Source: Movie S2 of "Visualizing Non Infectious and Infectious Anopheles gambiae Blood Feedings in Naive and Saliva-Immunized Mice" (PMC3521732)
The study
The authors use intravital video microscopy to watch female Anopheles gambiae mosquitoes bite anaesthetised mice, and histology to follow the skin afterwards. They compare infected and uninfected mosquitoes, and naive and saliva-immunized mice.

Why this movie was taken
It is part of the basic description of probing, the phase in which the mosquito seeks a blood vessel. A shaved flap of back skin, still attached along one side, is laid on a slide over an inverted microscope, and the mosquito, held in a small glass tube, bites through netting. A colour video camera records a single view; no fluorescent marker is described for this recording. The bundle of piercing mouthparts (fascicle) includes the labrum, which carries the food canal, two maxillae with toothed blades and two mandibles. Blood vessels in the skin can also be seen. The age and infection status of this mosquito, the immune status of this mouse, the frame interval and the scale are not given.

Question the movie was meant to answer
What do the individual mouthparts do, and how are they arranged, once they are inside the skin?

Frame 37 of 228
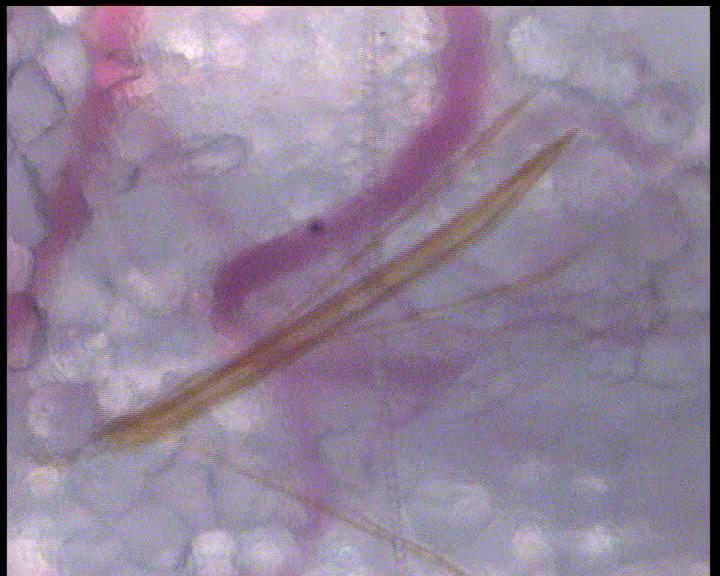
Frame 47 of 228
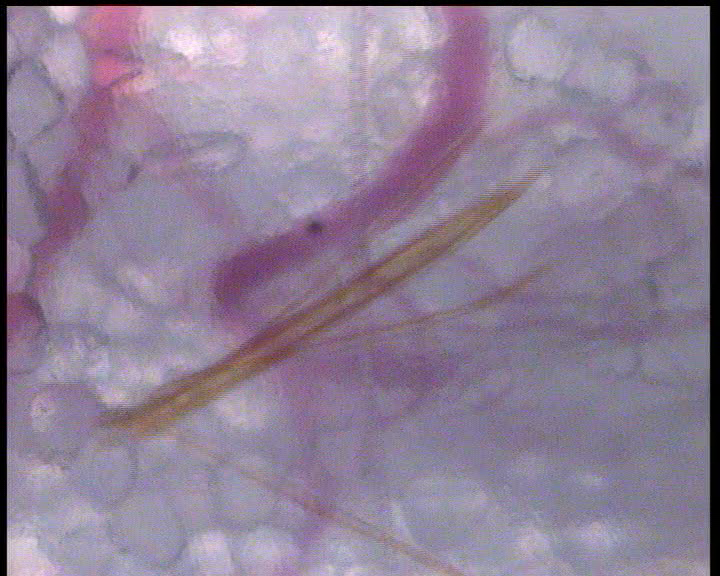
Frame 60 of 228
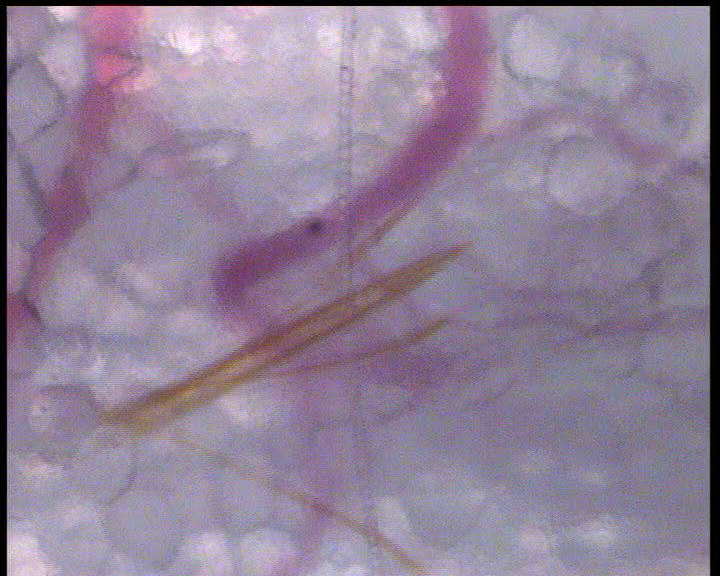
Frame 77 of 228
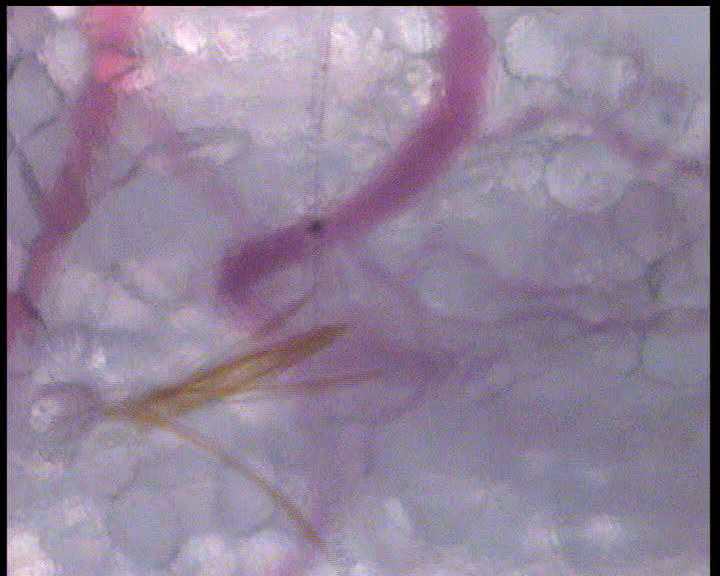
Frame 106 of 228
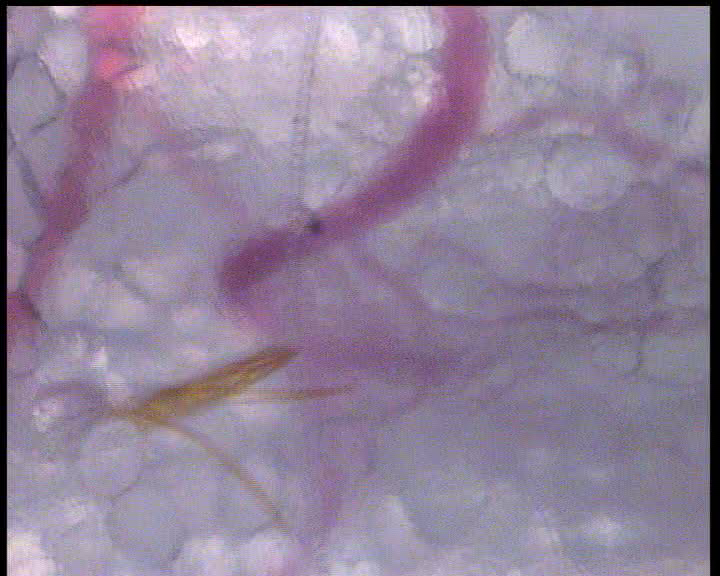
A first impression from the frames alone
Two stylets keep a rapid, phase-offset stroke while the fascicle is being withdrawn. Frames: the two strands repeatedly lengthen and shorten as the whole fascicle retreats. Their relative lengths differ at 98, 104, 106, 117, 124, 135 and 137, and at 137 the shaft-side strand is long while the basal strand is almost gone. The notes, which used consecutive frames, put the period at about three frames and the offset at about a third of a cycle. Established knowledge: alternate maxillary strokes are normally described as a way of advancing. Inference: the stroke generator seems to run independently of net direction, so it may free the bundle, brace it, or simply not be switched off. A one-third offset, rather than antiphase, would be an unusual pattern for a pair. A three-frame period is sampled so coarsely that both rate and phase could be aliased.

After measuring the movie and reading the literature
Mosquito mouthparts keep stroking while being pulled out
In one filmed bite, as a mosquito pulled its mouthparts out of mouse skin, two thin splayed strands and the tip of the main shaft kept sliding in and out about eight or nine times a second, out of step with one another but not in simple alternation.

What could not be tested comes first. This movie has no insertion, no muscle recording and no labels on the parts, and it is the only withdrawal here that could be tracked. So a 'stroke generator independent of direction' remains inference.

A mosquito's piercing bundle is usually described as sawing its way in, with toothed maxillae and labrum sliding past one another. Here the bundle is leaving. Over about frames 38-141 it backs out of the skin with thin strands splayed from the main shaft, and two strands keep lengthening and shortening. Consecutive frames show this by eye, including the first reader's frame 137 and its reversal in the next two frames.

The reader feared coarse sampling. The video is interlaced, so each frame holds two moments. Continuity says the odd rows came first. In that order the motion is smooth, near 8.5 strokes per second at an assumed 25 frames per second; the wrong order gives 16.4 Hz. Rates above 25 Hz are not formally excluded. The rhythm slows from about 9.1 to 8.1 Hz and is only weakly measured before about frame 55.

All three tracked tips oscillate, the shaft tip included. On average the basal strand leads the side strand by 102 degrees and the side strand leads the shaft by 127, over six windows of about three cycles. The two strands were in antiphase in none of six. But 'a third of a cycle' is too tidy: the strand-strand offset falls from 113 to 74 degrees, and is 76 once shaft motion is subtracted. Only the side-shaft offset is steady.

Passive strands held by tissue do not explain this: tips travel tens of pixels both ways, while tissue moves under one pixel, partly at the same rate. Active stroking is the best reading; its purpose is unknown.

Identity is the main gap. The side strand looks double, the authors mention mandibles as well as maxillae, and the shaft tip could be a stylet sliding along the labrum, as a blade does in Movie S4. A departure from antiphase in a maxilla pair is therefore not shown. Movie S4 shows a strand coming and going during retreat, but its noisy signal peaks near 4.4 Hz.

The paper notes one maxilla moving rapidly in another movie, without measurement. PMC7376018 describes reciprocating parts during insertion. Left as new, from a limited search: measured stroking during one withdrawal, with strands out of step but not alternating.

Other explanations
(1) Aliasing: frame data cannot separate 8.5 from about 16.5 Hz; field data do, given odd-first order. A rate near 41 Hz is not excluded, though it should blur: about 0.07. Aliasing can reverse the order of parts but cannot turn antiphase into about 100 deg, as all are sampled together.
(2) Passive strands held by tissue as the shaft slides: against, tips move tens of px in fixed coordinates, more than the shaft. For, a small stroke-rate motion exists in tissue. About 0.05.
(3) Antiphase pair plus whole-bundle bobbing: subtracting shaft motion leaves 76 deg, not 180, but subtraction is one-dimensional and strands bend and splay. About 0.15.
(4) Strands are not the two maxillae: the side strand looks double; the authors name mandibles too. About 0.5. Then nothing is shown about a maxilla PAIR.
(5) The shaft tip's oscillation is a second stylet sliding along a steadier labrum: a thin blade extends beyond the shaft in Movie S4. About 0.5. Then the labrum may not stroke, and comparison with the published labrum rhythm fails.
(6) Artefact of tracking: unlikely for the rhythm, visible by eye and in chroma and luma; possible for part of the basal phase drift.

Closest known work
Nearest opened besides the source: PMC7376018, whose introduction summarises insertion: left maxilla forward while labrum retracts, labrum forward while both maxillae retract, then right maxilla. Same: reciprocating parts with different timing. Differs: it describes insertion, with the labrum moving twice per maxillary cycle. What is left as new: stroking measured during withdrawal, a rate, and strands not in antiphase, in one bite. The single-rate shaft (double-rate power 0.05) is a difference only if the shaft tip is the labrum. PMC3521732 (source, opened): rapid movement of one maxilla, unmeasured. Found, not opened: PMC5760625 (mosquito-inspired brain probe), PMC4625056 (labrum receptors), PMC7535929 (biteOscope). The primary high-speed and anatomical studies cited by PMC7376018 were not read and may already hold rates or phases.

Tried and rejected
Polar and chroma kymographs show the rhythm but chroma cannot time fields. A first phase calculation in the 15-18.5 Hz band gave unstable angles (basal-side -9 to -158) and was replaced once the peak was known to be near 8.5 Hz. The first basal tracker caught a static cell edge; local background subtraction fixed it. A fourth, vessel-side strand came out nearly in phase with the shaft (-22 to +22 deg): if real, not every part has its own phase; its kymograph did not display and the shaft may contaminate it, so not relied on. The synthetic antiphase control (179 deg) tests only the spectral step. Movie S4's signal (4.4 Hz, noisy) does not support the same rate.

